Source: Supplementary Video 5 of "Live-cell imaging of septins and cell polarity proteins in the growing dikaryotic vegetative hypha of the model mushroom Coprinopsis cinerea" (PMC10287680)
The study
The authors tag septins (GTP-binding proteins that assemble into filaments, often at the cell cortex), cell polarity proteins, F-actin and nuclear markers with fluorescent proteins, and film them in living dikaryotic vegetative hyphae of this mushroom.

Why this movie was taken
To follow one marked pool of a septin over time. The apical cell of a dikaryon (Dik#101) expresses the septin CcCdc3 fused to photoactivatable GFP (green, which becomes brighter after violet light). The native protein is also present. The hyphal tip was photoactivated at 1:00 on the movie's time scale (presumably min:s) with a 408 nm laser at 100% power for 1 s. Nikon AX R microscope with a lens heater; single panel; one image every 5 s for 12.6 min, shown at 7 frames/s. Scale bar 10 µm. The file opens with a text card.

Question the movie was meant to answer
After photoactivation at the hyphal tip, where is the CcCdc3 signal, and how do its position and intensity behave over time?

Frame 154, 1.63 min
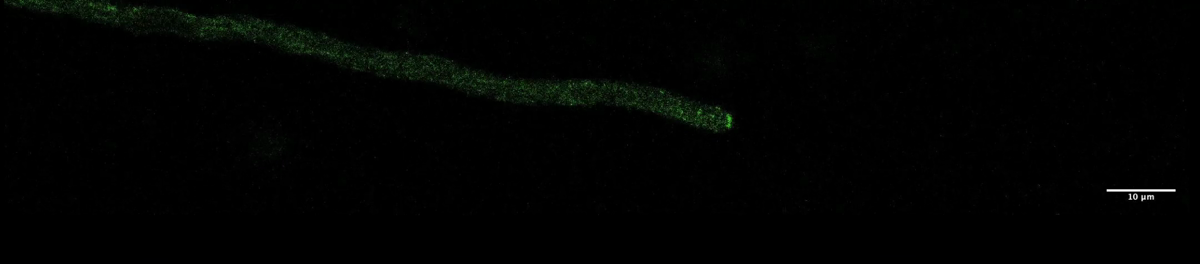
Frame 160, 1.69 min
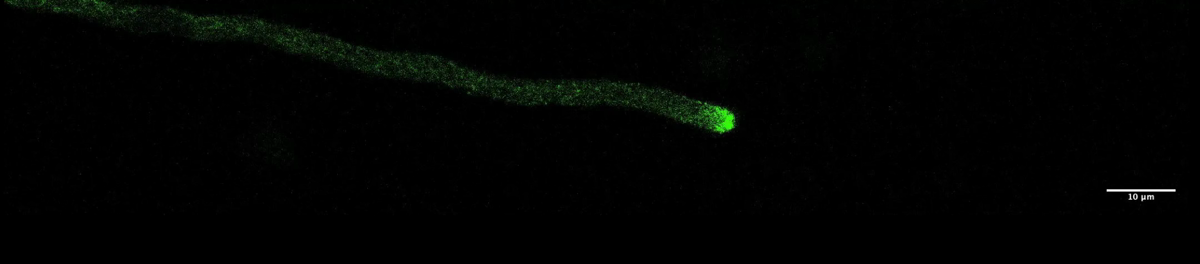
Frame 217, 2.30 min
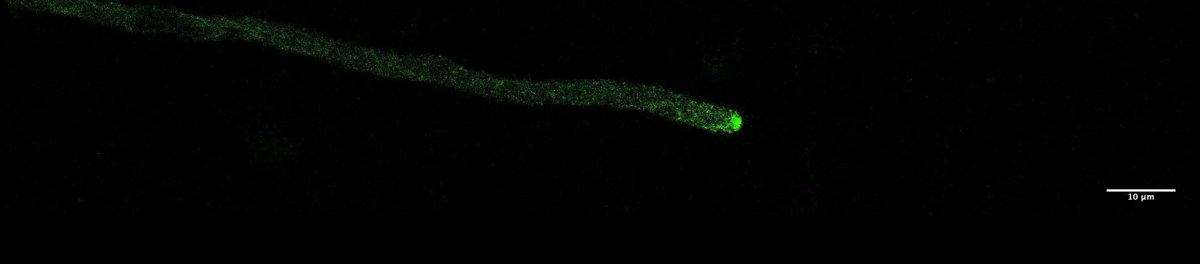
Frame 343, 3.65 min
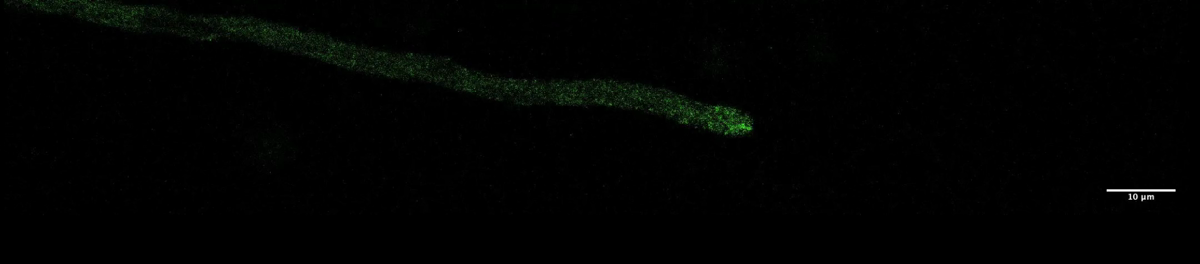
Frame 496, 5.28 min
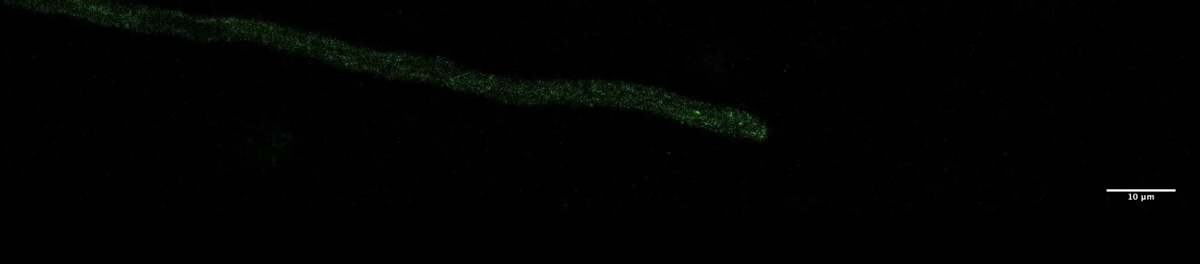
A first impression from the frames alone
Part of the photoactivated CcCdc3 cohort rides forward as an apical cap, then fades without leaving a lateral collar. Frames: after the pulse the dome signal resolves within tens of images into a compact cap. The cap stays at the very front while the tip advances by roughly its own depth (by 3.65 min) and then about twice that (by 5.28 min), and dims steeply. No bright ring or band is left where the tip was at the pulse. Knowledge: in other fungi septins can form apical caps or subapical collars, and stable cortical polymers would be left on the maturing wall. Inference: the assembly is either carried with the apex or repeatedly releases and recaptures subunits, with dark or native septin replacing the marked molecules. The loss of signal favours exchange but does not prove it.

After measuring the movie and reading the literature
Marked septin briefly rides the growing tip
In one mushroom filament marked at its tip by a flash of light, the peak of the marked septin moved forward with the tip for about 1.7 µm, then the signal faded within a few minutes, with some of it seen moving backwards; why it faded is not shown.

This is one hypha with one pulse, without a bleaching control, second label or z-stack. Exchange of septin molecules therefore remains untested. What can be asked is whether the marked CcCdc3 stays where it was lit or follows the tip, and for how long.

It follows the tip at first. Over images 12-36 the peak stays 0.9-1.3 µm behind the edge while the tip advances about 1.7 µm, and the marked zone shortens from 3.0 to about 2 µm. At image 28 a region riding with the edge keeps 0.53 of its excess, against 0.28 for the same-sized region fixed in the laboratory. Raw counts and artificial clipping give the same ordering, and no-pulse periods give only small values. Bleaching cannot move a peak forward.

The rest of the reader's account is too strong. Growth nearly stops at images 30-50 and the cap breaks up at images 40-48. At frame 343 about a fifth of the excess remains; at frame 496 none is measurable. The original place is not empty at once: it keeps 0.20-0.24 until image 54, as much as the tip then has. Rearward motion in the centre line appears in 5 of 5 windows between images 55 and 115, but in only 1 of 5 later windows, with two moving forward, and not in the lower line.

Several measurements speak against a clean turnover story. Longer retention at the apex than on the flanks, which I first inferred, is not robust: flank and tip keep 0.57 and 0.62 at image 28, and the flank keeps more later. Most signal lost from the front does not reappear in the next 14 µm, so bleaching, dilution or focus may account for much of the fading. Yet the 4-6 µm zone keeps 0.87 when the tip keeps 0.21, so redistribution is also real.

The best reading is a tip septin pool that follows growth while its marked members are lost. Movie 3 agrees, since constitutive CcCdc3 stays enriched at the moving tip; Movie 2 keeps CcCdc10 there without enrichment. Carriage and repeated recapture cannot be told apart.

Timing is uncertain: 249 distinct images do not fit both 5 s and 12.6 min; Fig. 1i favours about 3 s.

The paper reports fading, suggests bleaching or exchange, describes backward movement, and plots the forward band in Fig. 1i without describing it. Septin caps at growing tips and exchange in hyphal septin rings are known. What is left is a small measurement on one hypha.

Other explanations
1. Pure bleaching of a tip-associated pool: cannot move the peak, but could cause much of the fading, since most lost signal is not recovered behind and the shaft falls to about half over the movie. Contradicted as sole cause of loss by 4-6 µm keeping 0.87 while the tip falls to 0.21. Sole cause about 10%; major contributor about 50%. 
2. Static deposit on the wall: against, peak moves and the fixed place falls first. But a residual of 0.20-0.24 stays there until image 54, so a minor deposit or an out-of-focus ring is not excluded. For most of the pool about 5%. 
3. Bodily carriage of one cap: fits images 12-36, not later, when the cap is lost although growth resumes. About 15% as sole explanation of the forward phase; release and recapture is not distinguishable. 
4. Focus or tip bending at images 40-50 (profile becomes one off-centre peak): could exaggerate the sudden drop. About 15%. 
5. Light damage causing pause and release: one coincidence; similar slow periods start at images 112-122 and 205-214, so the pause is not peculiar to the pulse.

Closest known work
Nearest: PMC10287680 (source, opened by passages): same movie; fading, possible exchange and backward movement reported, and the forward band plotted in Fig. 1i. Left as new: only the measurement of the forward shift and its end in this one hypha. 
PMC3653863 (Neurospora, opened by passages): CDC-3-GFP and CDC-12-GFP apical cap, pattern broadly kept through germ tube outgrowth. Differs: no marked cohort in passages read. 
PMC4398349 (Candida hyphae, opened by passages): FRAP, Cdc10 exchanges between septal rings and cytoplasm, mobile fraction about 40%. Differs: rings, not tips; Cdc10. 
PMC3963935 (Aspergillus, opened by passages): caps and collars at hyphal tips; no turnover data in passages read. 
PMC2946335 (Ustilago, opened by passages): septin band behind the growing tip; no exchange data found.

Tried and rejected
Longer retention at apex than flanks: withdrawn, depends on how the edge is defined. First edge threshold jumped 0.53 µm at the pulse; replaced by a half-local-maximum edge (0.12 µm). Greedy streak tracking failed; line fits mostly did not beat shuffles. First Movie 3 measurement and the Movie 2 red channel caught text labels; Movie 3 redone. Pause caused by the pulse: not supported. Septin hole filled after the pulse: not pursued, brightness compression and optical thickness could fill it.

